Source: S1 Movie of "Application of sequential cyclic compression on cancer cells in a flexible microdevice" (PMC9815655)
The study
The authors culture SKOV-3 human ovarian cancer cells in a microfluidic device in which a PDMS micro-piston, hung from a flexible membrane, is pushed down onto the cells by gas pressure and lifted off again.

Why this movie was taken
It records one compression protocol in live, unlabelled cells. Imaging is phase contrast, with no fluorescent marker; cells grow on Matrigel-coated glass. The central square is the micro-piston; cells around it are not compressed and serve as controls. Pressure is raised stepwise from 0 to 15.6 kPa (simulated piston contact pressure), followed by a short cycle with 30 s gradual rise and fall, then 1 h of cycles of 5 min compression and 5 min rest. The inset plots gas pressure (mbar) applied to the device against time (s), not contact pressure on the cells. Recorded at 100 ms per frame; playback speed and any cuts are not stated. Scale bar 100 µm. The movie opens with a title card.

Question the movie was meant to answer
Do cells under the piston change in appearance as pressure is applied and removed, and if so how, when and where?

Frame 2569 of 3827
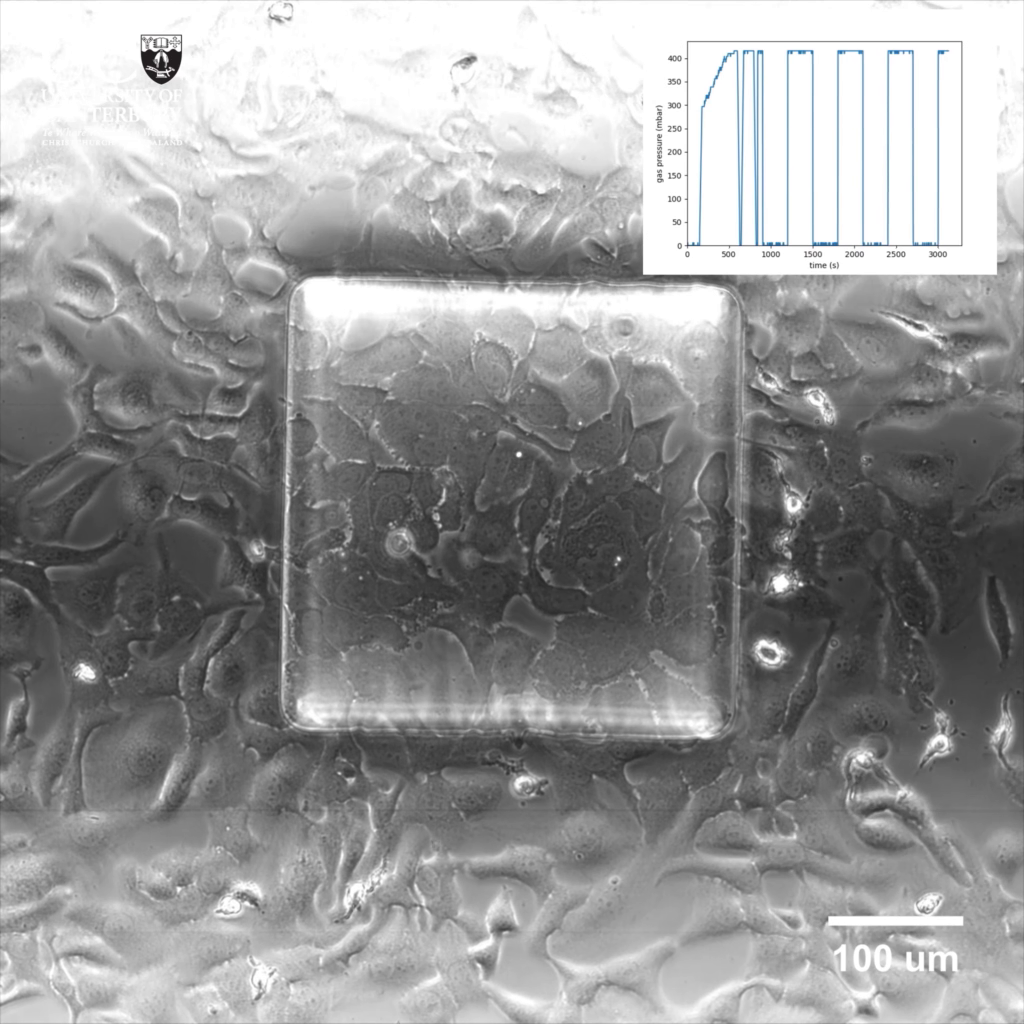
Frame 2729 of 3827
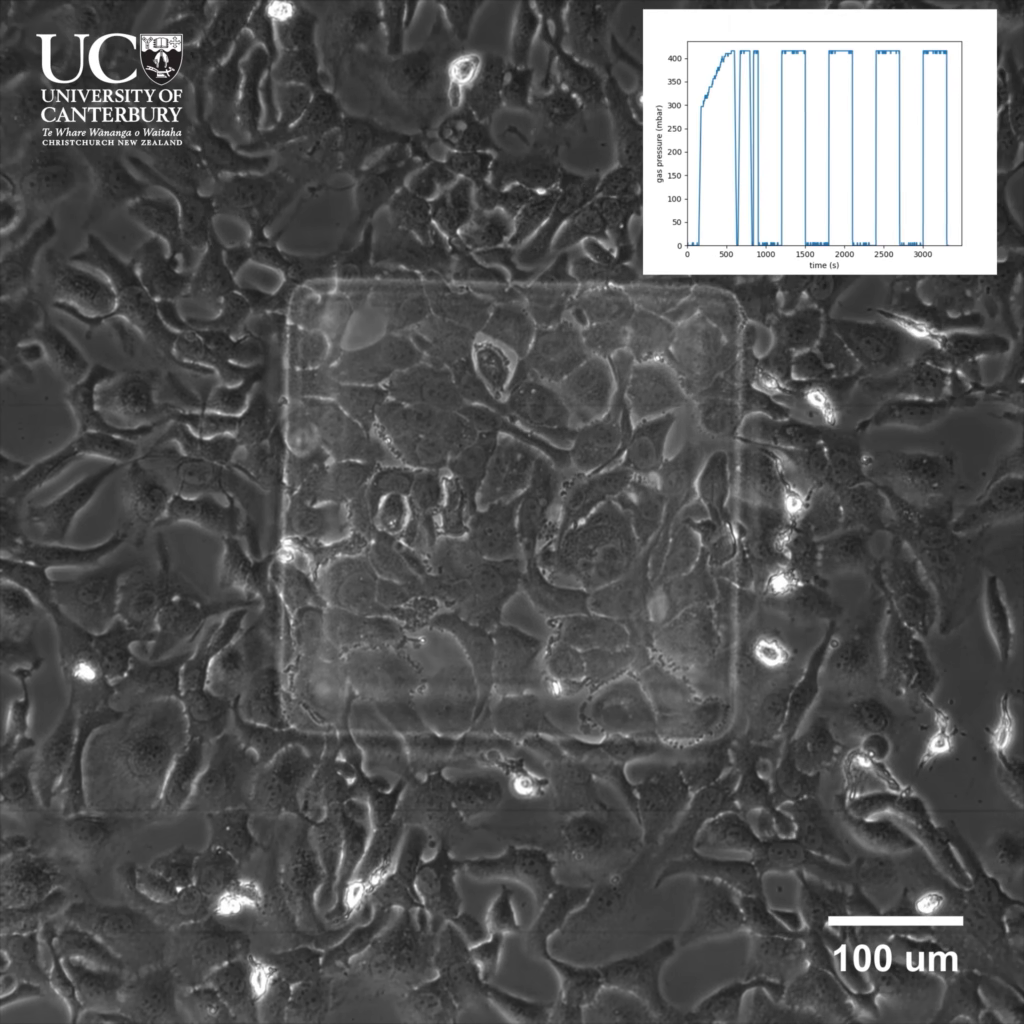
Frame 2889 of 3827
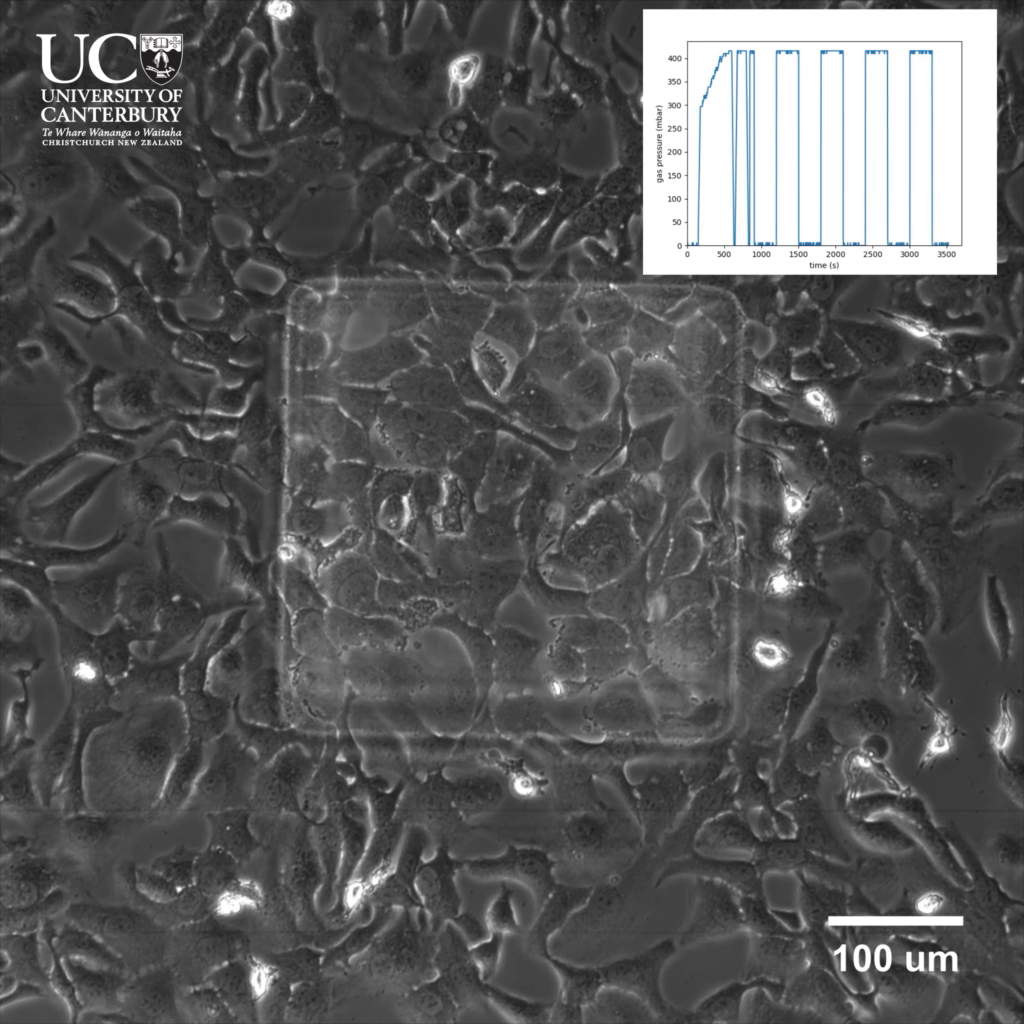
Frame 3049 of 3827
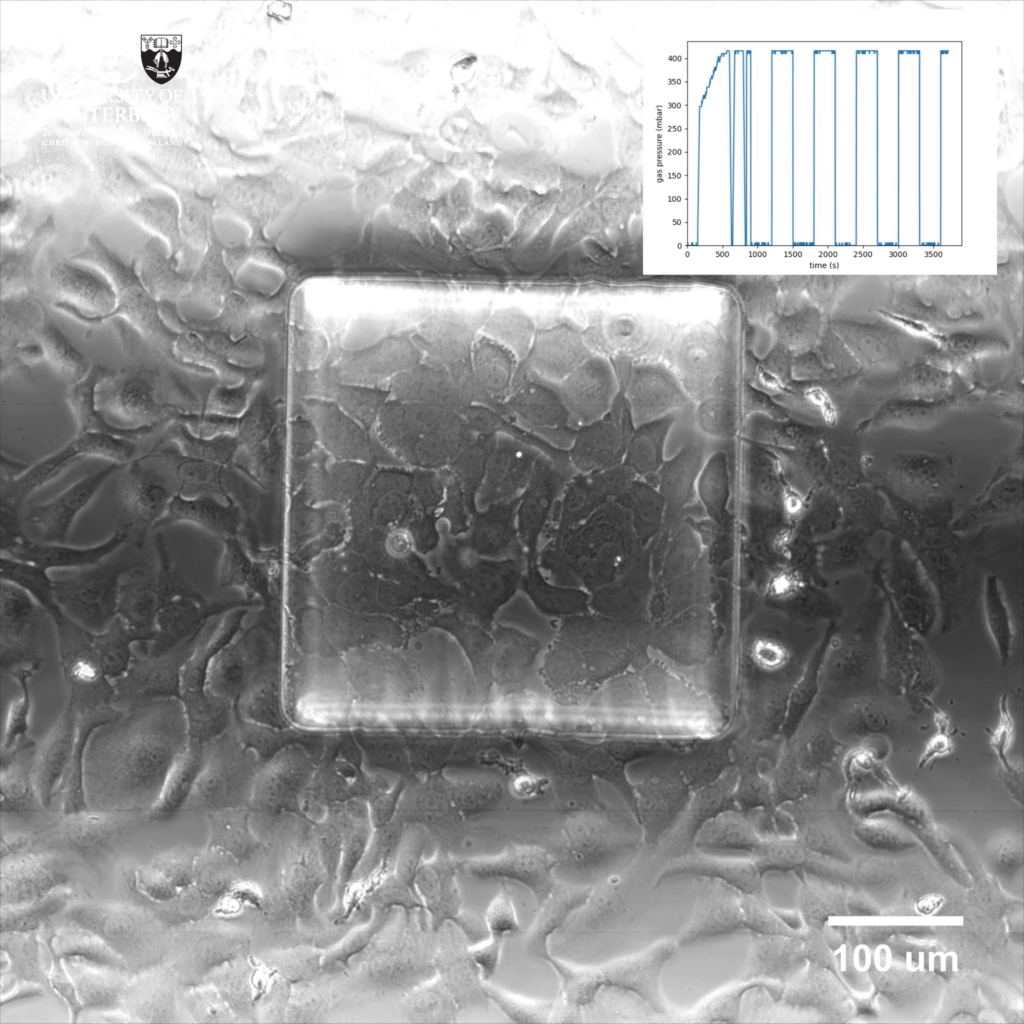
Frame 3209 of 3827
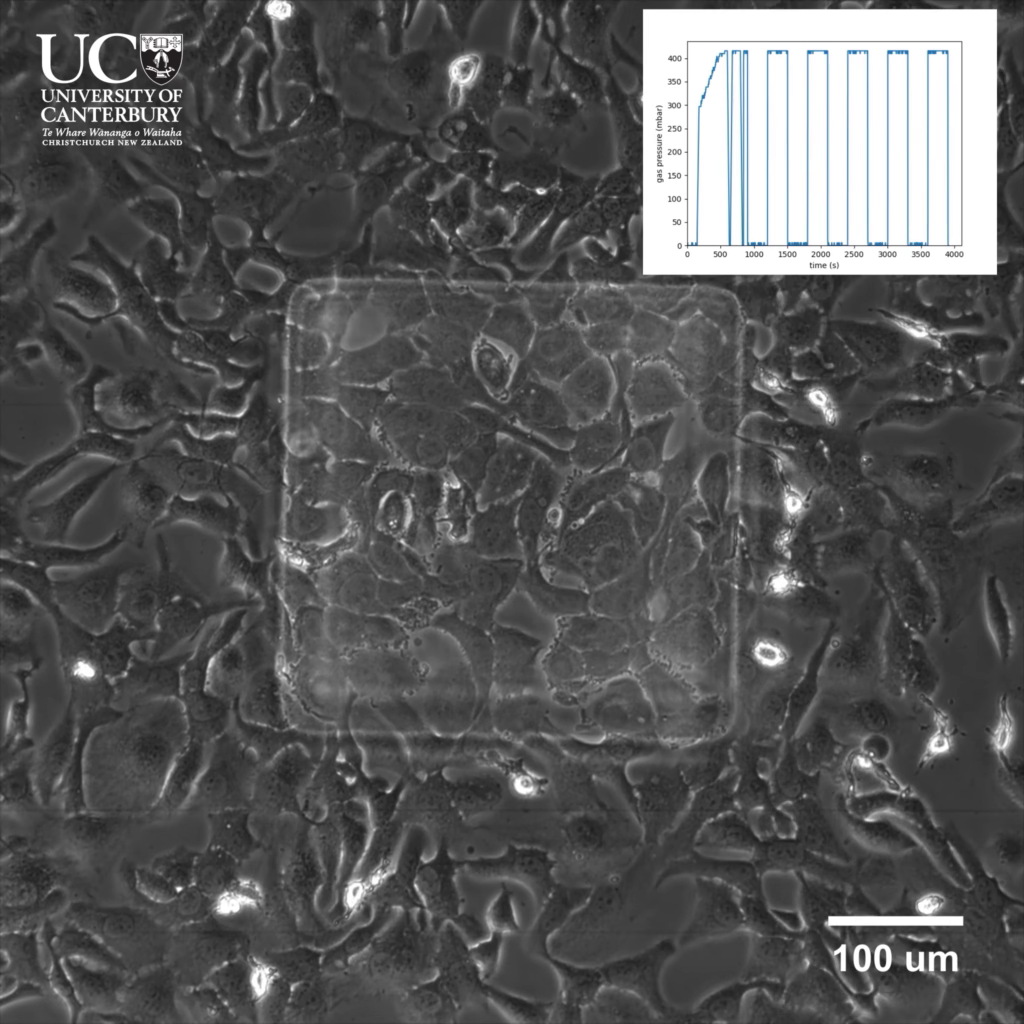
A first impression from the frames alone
A rim cell holds through three long squeezes, then fails stepwise and is ratcheted inward. The frames show a small refractile body outside the rim joined by a strand to a cell part inside, holding much the same place up to about frame 2404. From the fourth hold a larger bright mass sits outside under load and shifts inward on release (2569-2623 versus 2729). This repeats, and by 3715 a crumpled mass lies well inside the rim and stays there. Peak pressure is about the same in every hold, so late onset suggests fatigue-like loss of adhesion rather than a force threshold. Net inward movement at release is unexpected if the piston only pushes. By inference, cell parts may stick to the PDMS and be pulled as it lifts, or the tensed strand may recoil once outer anchors fail.

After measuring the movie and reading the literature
Body beside piston gets pulled under it
In one place in one movie, a small bright body just outside a piston pressing on cancer cells barely moves for several squeezes, is then reached by material slowly squeezed out from a cell under the edge, and afterwards jumps inward at each of the last three lift-offs, ending under the piston.

This is one body at one rim site in one movie. It jumps far inward at 3 of 6 long-hold releases. The tests that would establish why (adhesion marker, flow tracer, passivated piston) cannot be run on this movie.

At the left rim a granular cell part lies under the PDMS, beside a small refractile body about 15 um outside. The body rests at x = 265, 262, 262, 266 px, then 284, 299 and 322, with the rim at 286. Its release jumps are 3, 3, 6, 49, 31 and 57 px, each within about 9 s. The adjacent uncompressed field moves at most 0.3 px. Template matching confirms the small jumps but fails on the large ones, because the body changes appearance; those rest on the peak tracker and on the frames themselves.

The first reader's account needs correcting. Only the body holds. The cell part is squeezed outward in 6 of 6 holds, by 4-8 px in the granule patch, and springs back. A neighbour inside the rim creeps too, by 3 px in the first hold and about 1 px later. The extruded lobe reaches the body in hold 3 and lies under it in hold 4; only then does the body travel. Three earlier loads also preceded the six holds.

Contact with the lobe is therefore a simpler trigger than fatigue, though one event cannot separate contact from cycle number. Extrusion does not grow with cycles, which speaks against progressive yielding of the cell part; adhesion itself was not imaged.

Inward motion at release has an ordinary candidate: medium drawn under a rising piston, which expels it again on descent. The body moves out abruptly at both later loadings, and relaxes outward after 2 of 3 big jumps. One other body on the right rim bobs 1-4 px toward the piston at all six releases. But 14 of 15 reliably matched outside bodies do not move, and only two adjoining segments of 33 along three rims show large change. Flow alone is thus not enough; the body must have come loose. Sticking to PDMS remains possible.

The paper describes slow bulging and recovery, and its reply to reviewers says peripheral cells are pushed out and buckle back. Figures 1, 2, 3, 5, S3 and S5 show no such event. What is left as new is the late uptake and net inward stepping of one object: real, probably passive, and of limited interest beyond a caution about lateral forces during unloading.

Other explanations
(1) Brief sticking to PDMS at lift-off, 20%. For: transient overshoot; the piston may have met Matrigel solution (inferred from Fig 1b). Against: the body lies outside the contact face and moves outward again on re-loading; retention on the raised piston is out of focus, so untested.
(2) Fatigue-like loss of glass adhesion, 18% (alone or contributing). For: late onset at about constant set pressure; stepwise net shift; 14 of 15 other bodies stay put, so loss of anchorage at this one is likely at some point. Against: outward creep of the cell part is not larger late (6 of 6 holds, similar or smaller); lobe contact offers another trigger. Adhesion was never imaged, and the number of cycles cannot be separated from lobe contact with one event.
(3) Active contraction or migration, under 5%: 23-43 um in <= 9 s locked to the valve, little motion in rests.
(4) Drift, optics or tracker artefact, about 2%: adjacent field stable to 0.3 px; rest-to-rest net change persists; but template matching fails for the large jumps, so their exact size is uncertain by several px.

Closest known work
Nearest: PMC9815655 (source; passages opened, plus s012). Same: slow bulging under load, recovery on lift-off, peripheral cells pushed out and buckling back. Left as new: late onset, an outside body taken up by the extruded lobe, and its net inward steps at release, n = 1.
PMC6198036 (Ho et al. 2018; keyword passages opened): cyclic compression of single adherent cells; the passages returned contain nothing on rim transport.
PMC11751512 (same group, 2024; keyword passages opened): SKOV-3 alignment around suspended pistons without contact; different phenomenon.
Broader searches gave nothing closer. Squeeze flow between moving plates is established physics.

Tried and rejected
Drift and load-dependent optical shift: rejected at this rim. A general inward jump of outside bodies at release: not found, 14 of 15 stay still. A general rim effect: not found in 31 of 33 segments at comparable size. Growing extrusion with cycle number: not found. Template matching of the large jumps: failed. Outermost-changed-pixel measure: confounded by the body, not used. S2 for kinetics: stills only.

